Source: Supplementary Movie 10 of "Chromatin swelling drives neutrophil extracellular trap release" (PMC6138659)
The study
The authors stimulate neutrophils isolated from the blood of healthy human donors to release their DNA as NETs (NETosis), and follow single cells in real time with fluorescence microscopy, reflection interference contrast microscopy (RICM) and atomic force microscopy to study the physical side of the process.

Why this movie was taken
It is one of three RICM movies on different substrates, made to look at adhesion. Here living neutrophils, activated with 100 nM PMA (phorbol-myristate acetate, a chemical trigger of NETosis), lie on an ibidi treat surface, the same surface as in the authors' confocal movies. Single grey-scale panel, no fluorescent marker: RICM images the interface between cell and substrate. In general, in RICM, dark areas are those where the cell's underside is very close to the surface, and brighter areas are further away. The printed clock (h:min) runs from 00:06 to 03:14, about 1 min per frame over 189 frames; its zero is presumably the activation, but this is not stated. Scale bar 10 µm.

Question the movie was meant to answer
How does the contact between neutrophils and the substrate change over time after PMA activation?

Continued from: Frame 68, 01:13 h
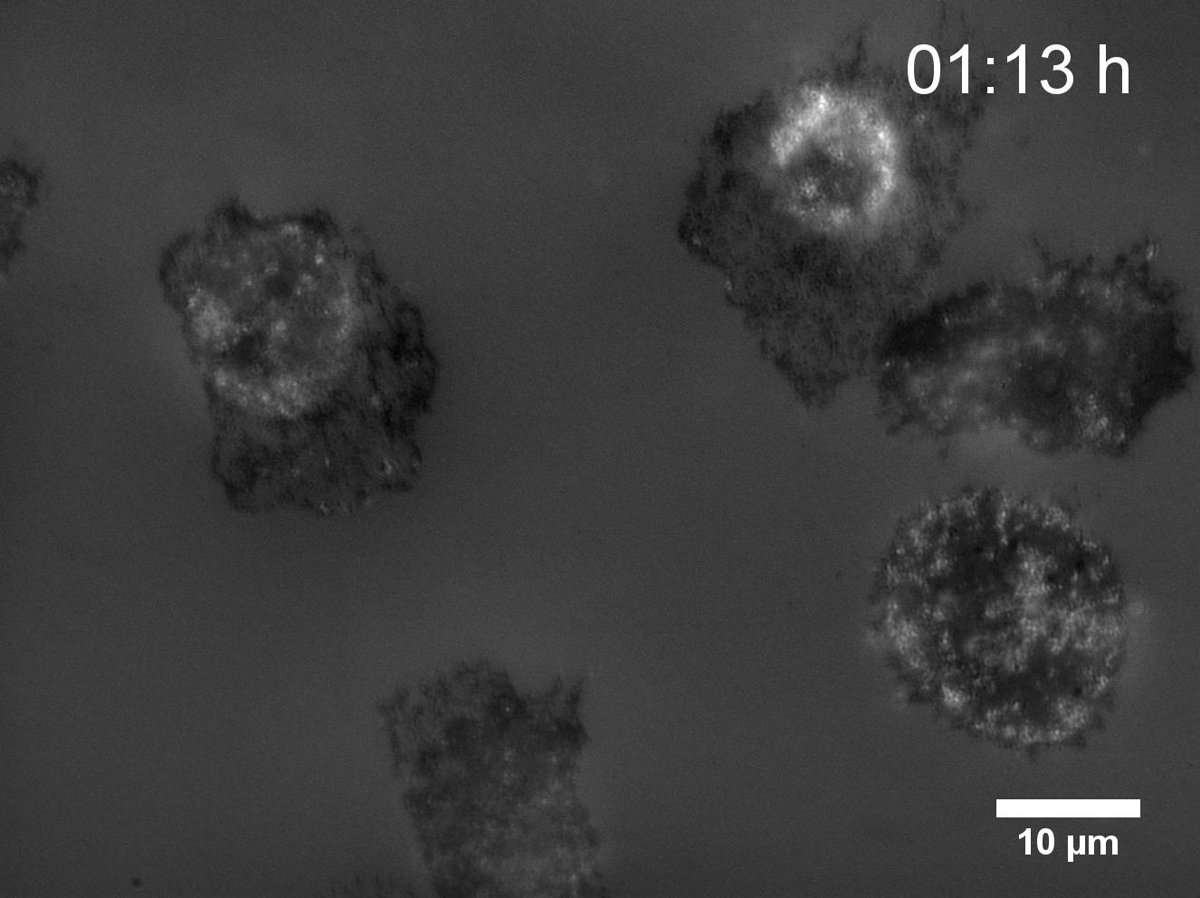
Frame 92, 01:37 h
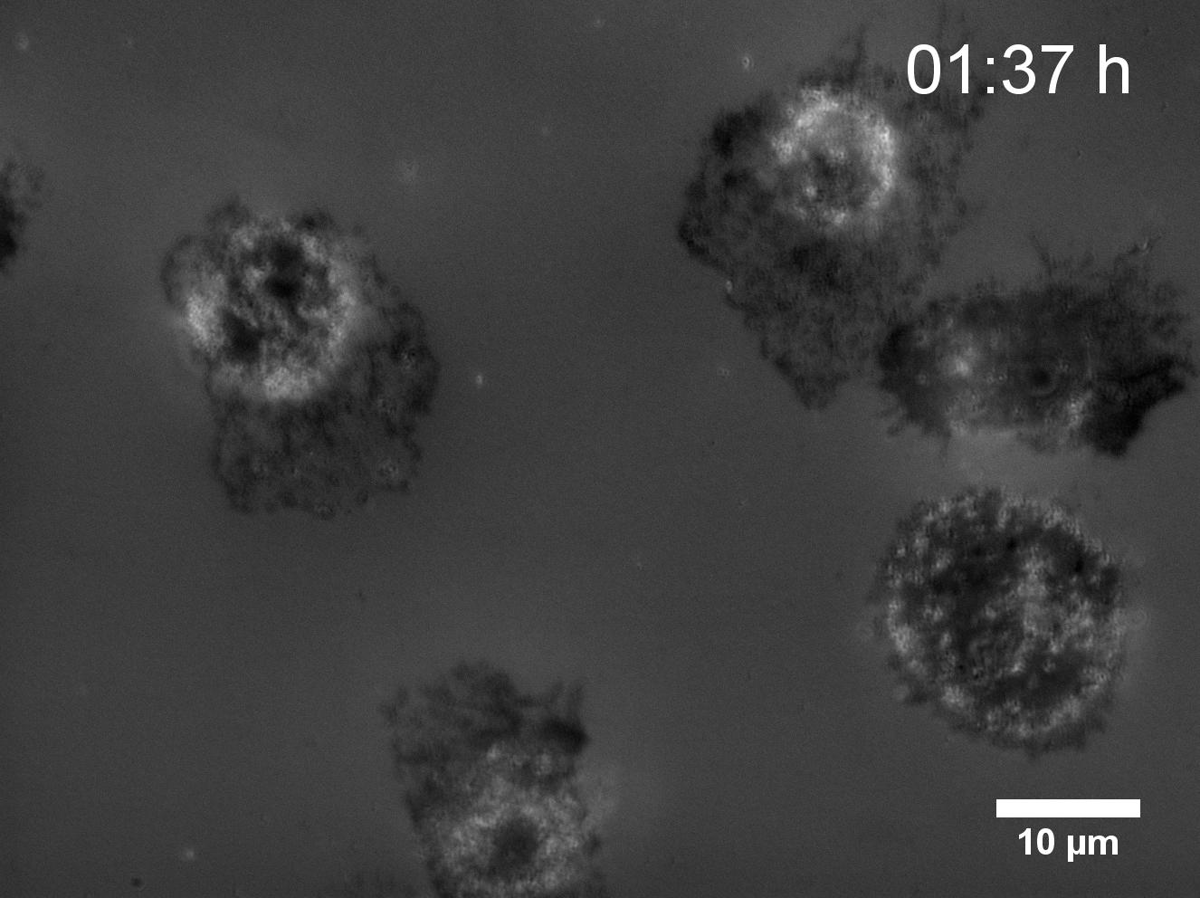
Two more neutrophils pass through an abrupt step like the upper cell's, each at its own time. The left cell no longer contracts; from about 01:17 its rim lifts while dark patches spread across its centre. At 01:32 almost its whole base lifts within one minute, and its pattern then nearly stops changing. In the lower cell a speckled body separates from the dark mesh of its far end from about 01:19, and by 01:33 its edge is a clear rim roughly 12 µm wide around a darker centre. At 01:35 this rim too lifts within a minute, over a footprint that stays anchored.

In that same minute a diffuse, grainy cloud appears beside the lower cell, just outside its footprint. This could be material expelled by a ruptured cell, perhaps chromatin, though an overhanging bleb would look similar. A sudden step followed by stillness fits membrane rupture better than slow settling, but no DNA or membrane label tests this. Before the steps, swelling chromatin may have pressed the centres down; RICM brightness repeats with height, so a dark centre need not mean contact.

The elongated cell again moves its tight contact: the end beside the upper cell loosens, and from about 01:25 a sharply bounded cap forms at the far corner, resembling the upper cell's fringe before its collapse. Its ringed spot reappears in place, probably a vacuole. The upper cell's base has hardly changed since its own step, and the round cell stays speckled and spread, so speckling does not lead to prompt rounding.

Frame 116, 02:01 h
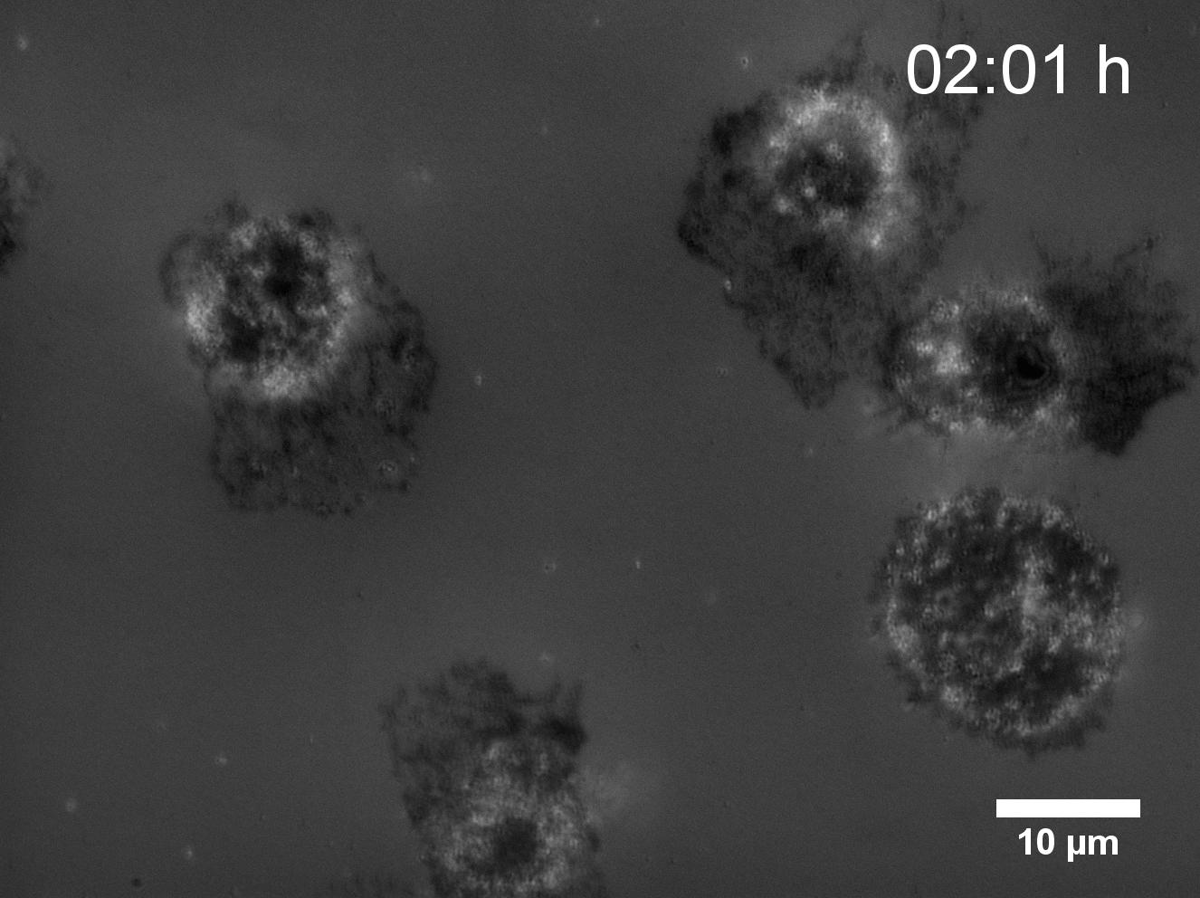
The elongated neutrophil, the last of the polarised cells still spread, now withdraws its body from the far end, leaves its grip behind and then passes through the same abrupt step. A curved, lifted edge that cuts across the footprint beside the ringed spot is visible by about 01:42 and sharpens until 01:53. Between 01:53 and 01:54 the body's rim lifts and its centre darkens in one step, leaving a speckled rim around a darker base, about 12 by 10 µm, that changes little afterwards. The cortex therefore probably yields locally and slowly before tension gathers the body, whereas the final step looks like a separate, sudden event, perhaps membrane rupture.

The far corner's tight cap stays dark within the abandoned sheet, so, unlike the upper cell's fringe, it did not have to break up before rounding. The ringed spot deforms into an irregular dark area with nested fringes, implying a curved membrane or vacuole there rather than simply tighter contact.

The upper cell makes a second, smaller step at 01:41: its base darkens centrally while its lifted rim spreads toward this neighbour. Within one minute this is too quick for gradual chromatin swelling and could be body contents shifting or leaking outward. The left and lower cells barely change, and the round cell remains spread and speckled without such a step.

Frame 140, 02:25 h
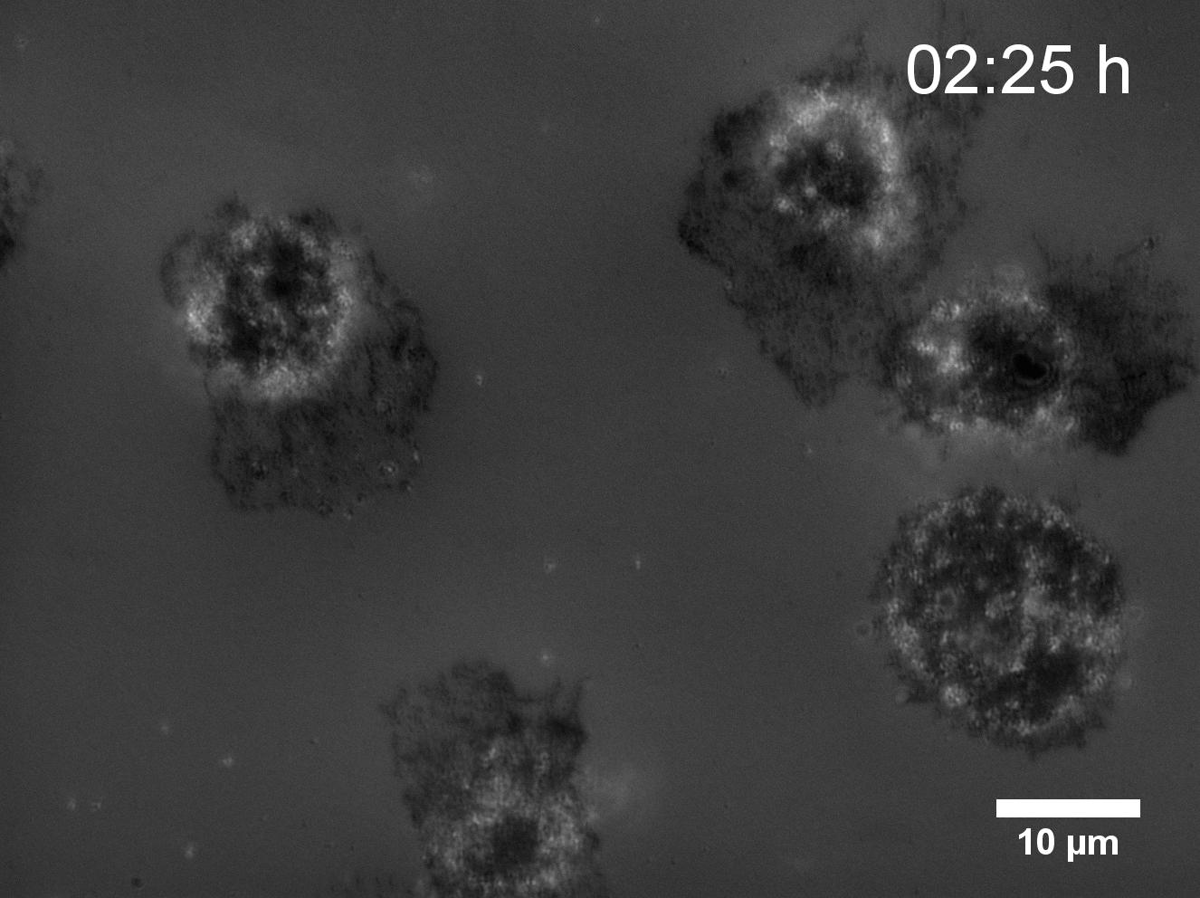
The neutrophils have reached a mechanical plateau: over 24 minutes no body contracts further, and no abandoned sheet visibly peels away. The four rounded bodies keep the patterns left by their abrupt steps, and the round cell, which showed no such step, has slowed gradually to the same stillness; at the start the undersides rearranged from minute to minute. Active cortical movement has therefore probably largely stopped, and what remains is membrane held passively by adhesions or unspecific sticking, so persistent contact no longer implies an active grip.

The changes are slow and local. In the elongated cell, the irregular dark area at the former ringed spot lengthens gradually into a two-lobed form and its nested fringes distort; a vacuole or membrane fold is probably settling. The round cell's dark patch becomes somewhat more compact, and faint round bodies still sit just outside its flanks, possibly blebs or vesicles. It has now stayed spread long after becoming speckled, so cortical loss alone may not be enough to round a cell. RICM does not identify chromatin, so whether these cells have already released NETs remains open.

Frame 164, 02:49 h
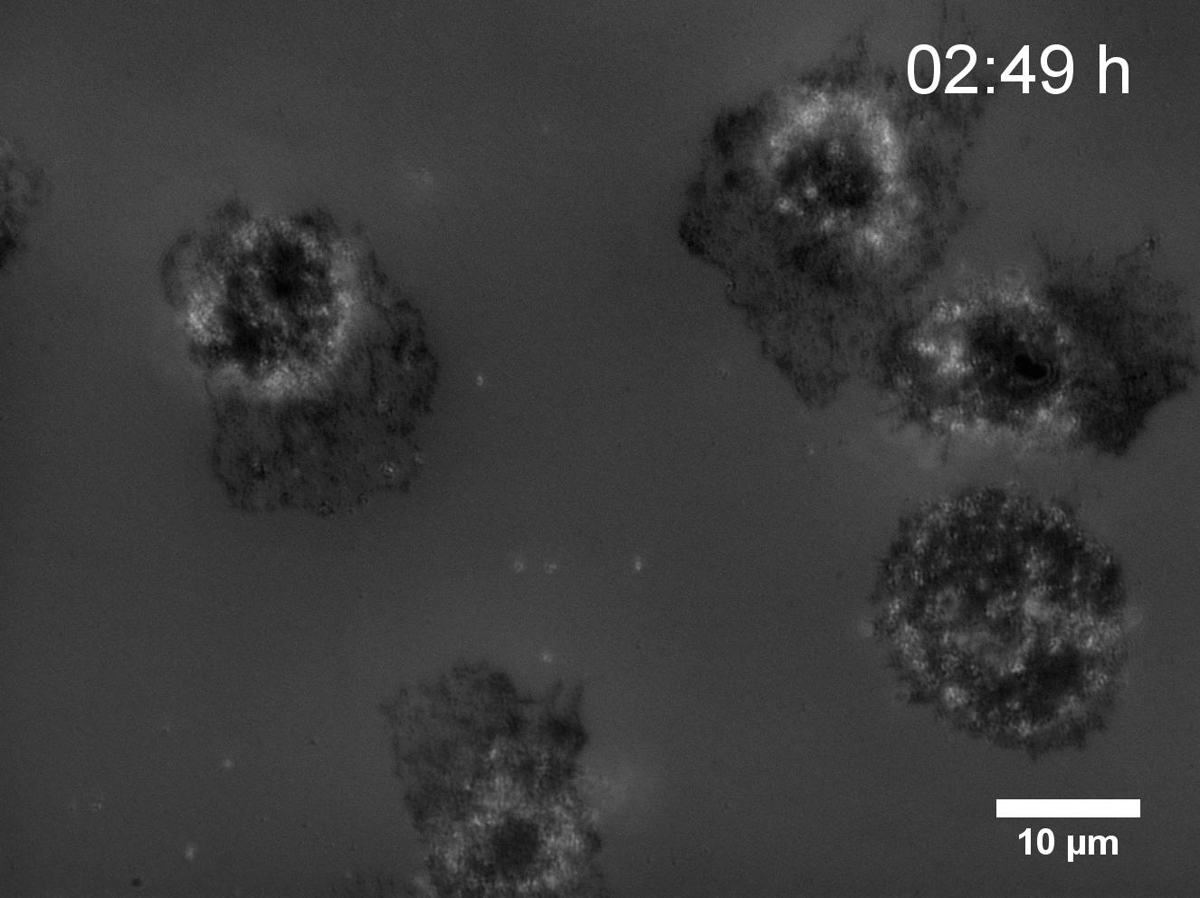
The neutrophils remain in the mechanical plateau: over another 24 minutes no body contracts or spreads, and the abandoned sheets keep their outlines and most of their fine streaks. This further supports passive membrane attachment, since a working actin cortex would have gone on rearranging the undersides. The round cell is still spread, so its failure to round now looks less like a simple delay; its membrane may be stuck at too many points, or contractile force may have been lost before it could gather the body.

In the elongated cell, the irregular dark area keeps nearly the same two-lobed form, so its earlier reshaping has largely stopped. A faint ringed body beside this cell's flank varies in clarity, as a loosely tethered bleb or vesicle might. The upper and left cells show only slight changes in graininess around their dark centres.

This long stillness after the abrupt steps is what ruptured, dead cells would show, but a living cell without a working cortex might look the same here, and chromatin stays invisible.

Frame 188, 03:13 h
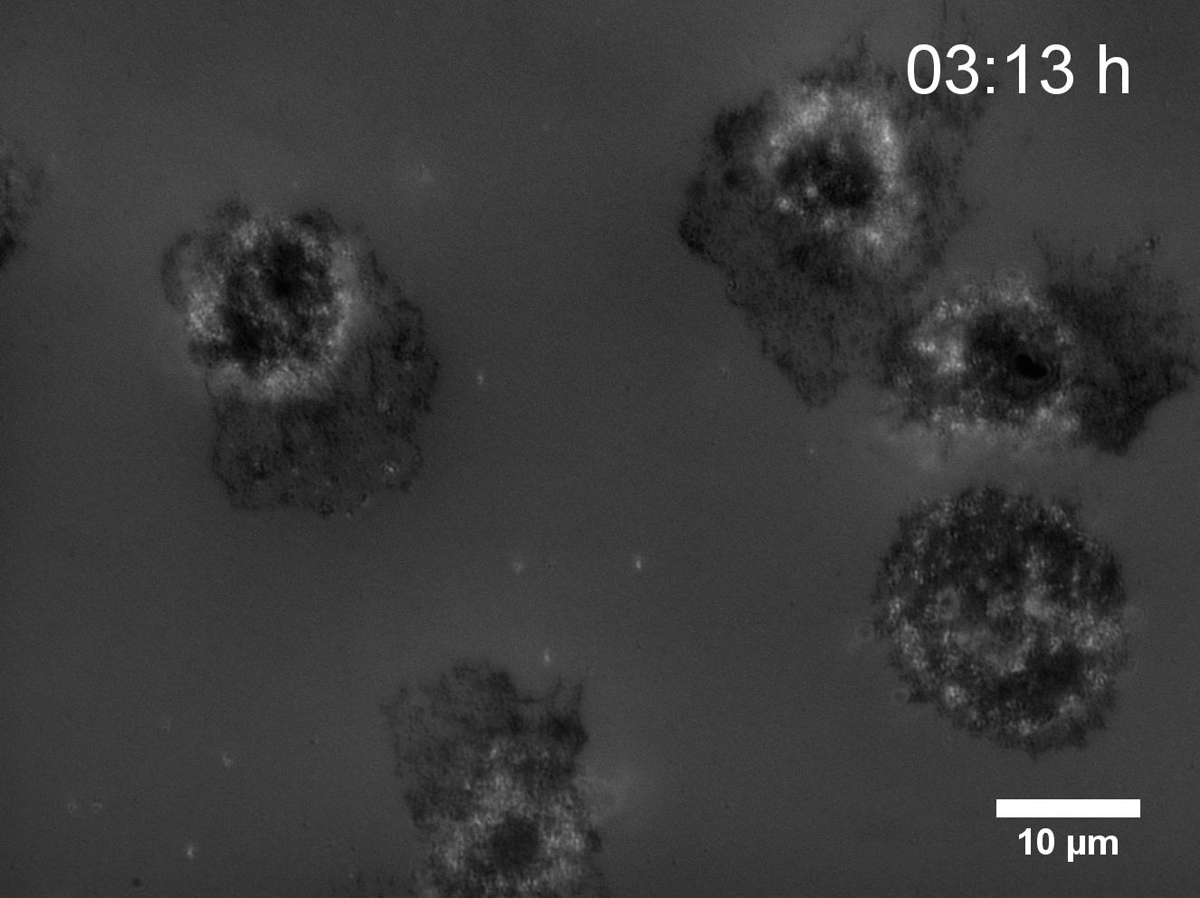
The neutrophils stay mechanically quiet to the end of the movie: over these 24 minutes no body contracts or spreads, and no abandoned sheet peels away. Even the fine speckles and streaks largely keep their places, as expected if the membrane is held passively rather than by a working actin cortex. The elongated cell's two-lobed dark area also keeps its form, which favours a settled membrane fold over an active vacuole. The ringed body on its flank still only varies in clarity, and the round cell never gathers its body.

Over the whole movie, contact first flickers within fixed margins, then turns speckled or mesh-like at different times. Four cells then draw their bodies inward between about 00:50 and 01:53, leaving adherent sheets, and each of the four finally changes its contact in one abrupt minute (01:13, 01:32, 01:35 and 01:54), after which its pattern settles. Remodelling therefore stops while the footprints persist. The abrupt minutes may mark membrane rupture, but RICM cannot show whether or when these cells released NETs.

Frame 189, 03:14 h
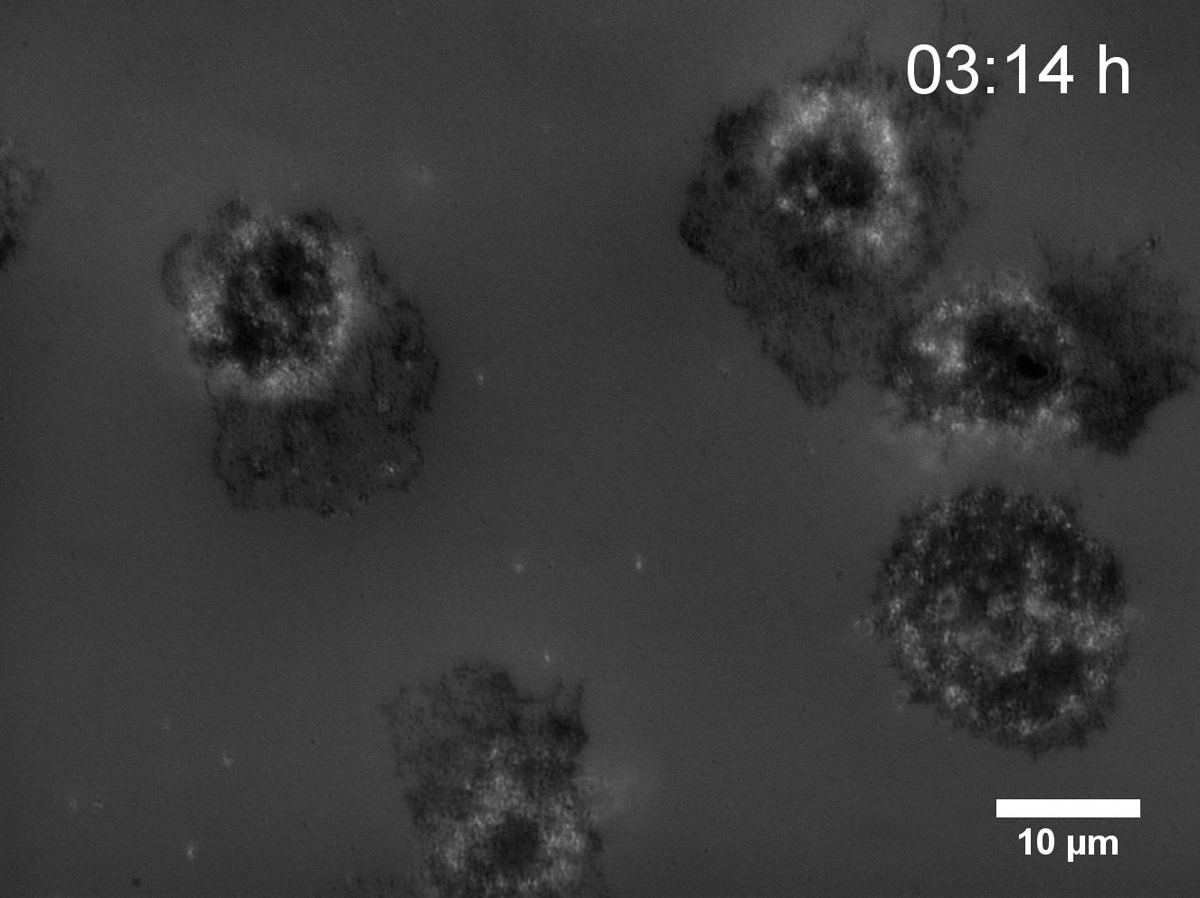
The neutrophils do not visibly change in this last minute: every rounded body, abandoned sheet and speckled contact keeps its place, including the elongated cell's two-lobed dark area and the round cell's mottled underside. At the start, one minute was enough for the living cortex to rearrange the mottling, so this stillness again fits membrane that is held passively, probably by leftover adhesions and unspecific sticking.

The loss of actin and integrin activity is inferred from this stillness, not seen. Whether these cells are already dead or have ruptured higher up stays open, since this contact image cannot show it.

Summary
PMA activates protein kinase C. From other work, this activates integrins [PMC7502743], and neutrophils flatten before their nuclei swell [PMC10418979]. At 00:06 the cells are already spread, with close contact along spiky margins. Until about 00:34 their undersides are remodelled from minute to minute within nearly fixed outlines, probably by a living actin cortex.

The round cell then forms brief tight contacts and turns speckled by 00:44. The upper cell's fringe becomes a mesh by 00:45. Four bodies then draw inward: upper (about 00:50–00:58), left (01:03–01:13), lower (about 01:19–01:34) and elongated (about 01:42–01:53). Each leaves a thin adherent sheet on its old footprint, probably because remaining tension gathers the body once the cortex fails; other groups report early actin loss in NETosis [PMC7502743, PMC4471680].

Each gathered body then changes its contact within a single minute: upper 01:13, left 01:32, lower 01:35, elongated 01:54. Its pattern then settles, with one further step in the upper cell at 01:41. These steps may mark membrane rupture. The round cell stays spread and slows gradually. From about 02:01 to 03:14 little changes. Cortical breakdown and rupture are inferred; chromatin and NET release cannot be identified.

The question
Contact passes from an active, broadly spread state to a speckled or mesh-like one. In four of five cells the area beneath the body then shrinks, and finally the contact changes abruptly and settles. The footprint does not shrink, because adherent membrane remains behind, so the cells do not simply detach.

Frames 00:06 and 00:33 show remodelling within fixed margins; 01:13 shows the upper and left cells rounded, the upper one just after its step, and the round cell speckled. Frames 02:25 and 03:14 show the plateau.

The movie answers partly: the sequence and timing are clear, but RICM measures neither adhesion strength nor integrin engagement. Recording starts at 00:06, the cells are few, and there is no unstimulated control here. Nor does it show that adhesion is needed: PMA-induced NETosis also occurs on non-adhesive surfaces [PMC6781793].

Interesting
1. The abrupt step follows completed rounding by about 15 minutes in the upper cell and 20 in the left, but only a minute or so in the lower and elongated cells. At the lower cell's step a diffuse cloud appears just outside its footprint. In the study's confocal movie on the same surface, rounded cells can leak chromatin about 15–25 minutes after rounding. I am sure of the steps, moderately confident that they mark rupture, and unsure that the cloud is chromatin. RICM with a DNA dye and a membrane dye would test this.

2. The round cell is among the first to become speckled, yet never rounds and shows no whole-base step. Cortical breakdown and contraction may be separable, the latter needing remaining actomyosin or fewer sticking points. I am sure of the observation, unsure of the cause. Imaging actin and DNA together with RICM, with or without myosin inhibition after speckling, would test this.

3. Very tight contact can appear before collapse, but its fate differs: the upper cell's fringe dissolves before rounding, whereas the elongated cell's far cap survives in the abandoned sheet. The caps may be thin membrane sheets rather than strong adhesions; confidence is moderate that their fates differ, low on what they are. Dual-wavelength RICM plus membrane and integrin labels could distinguish these.

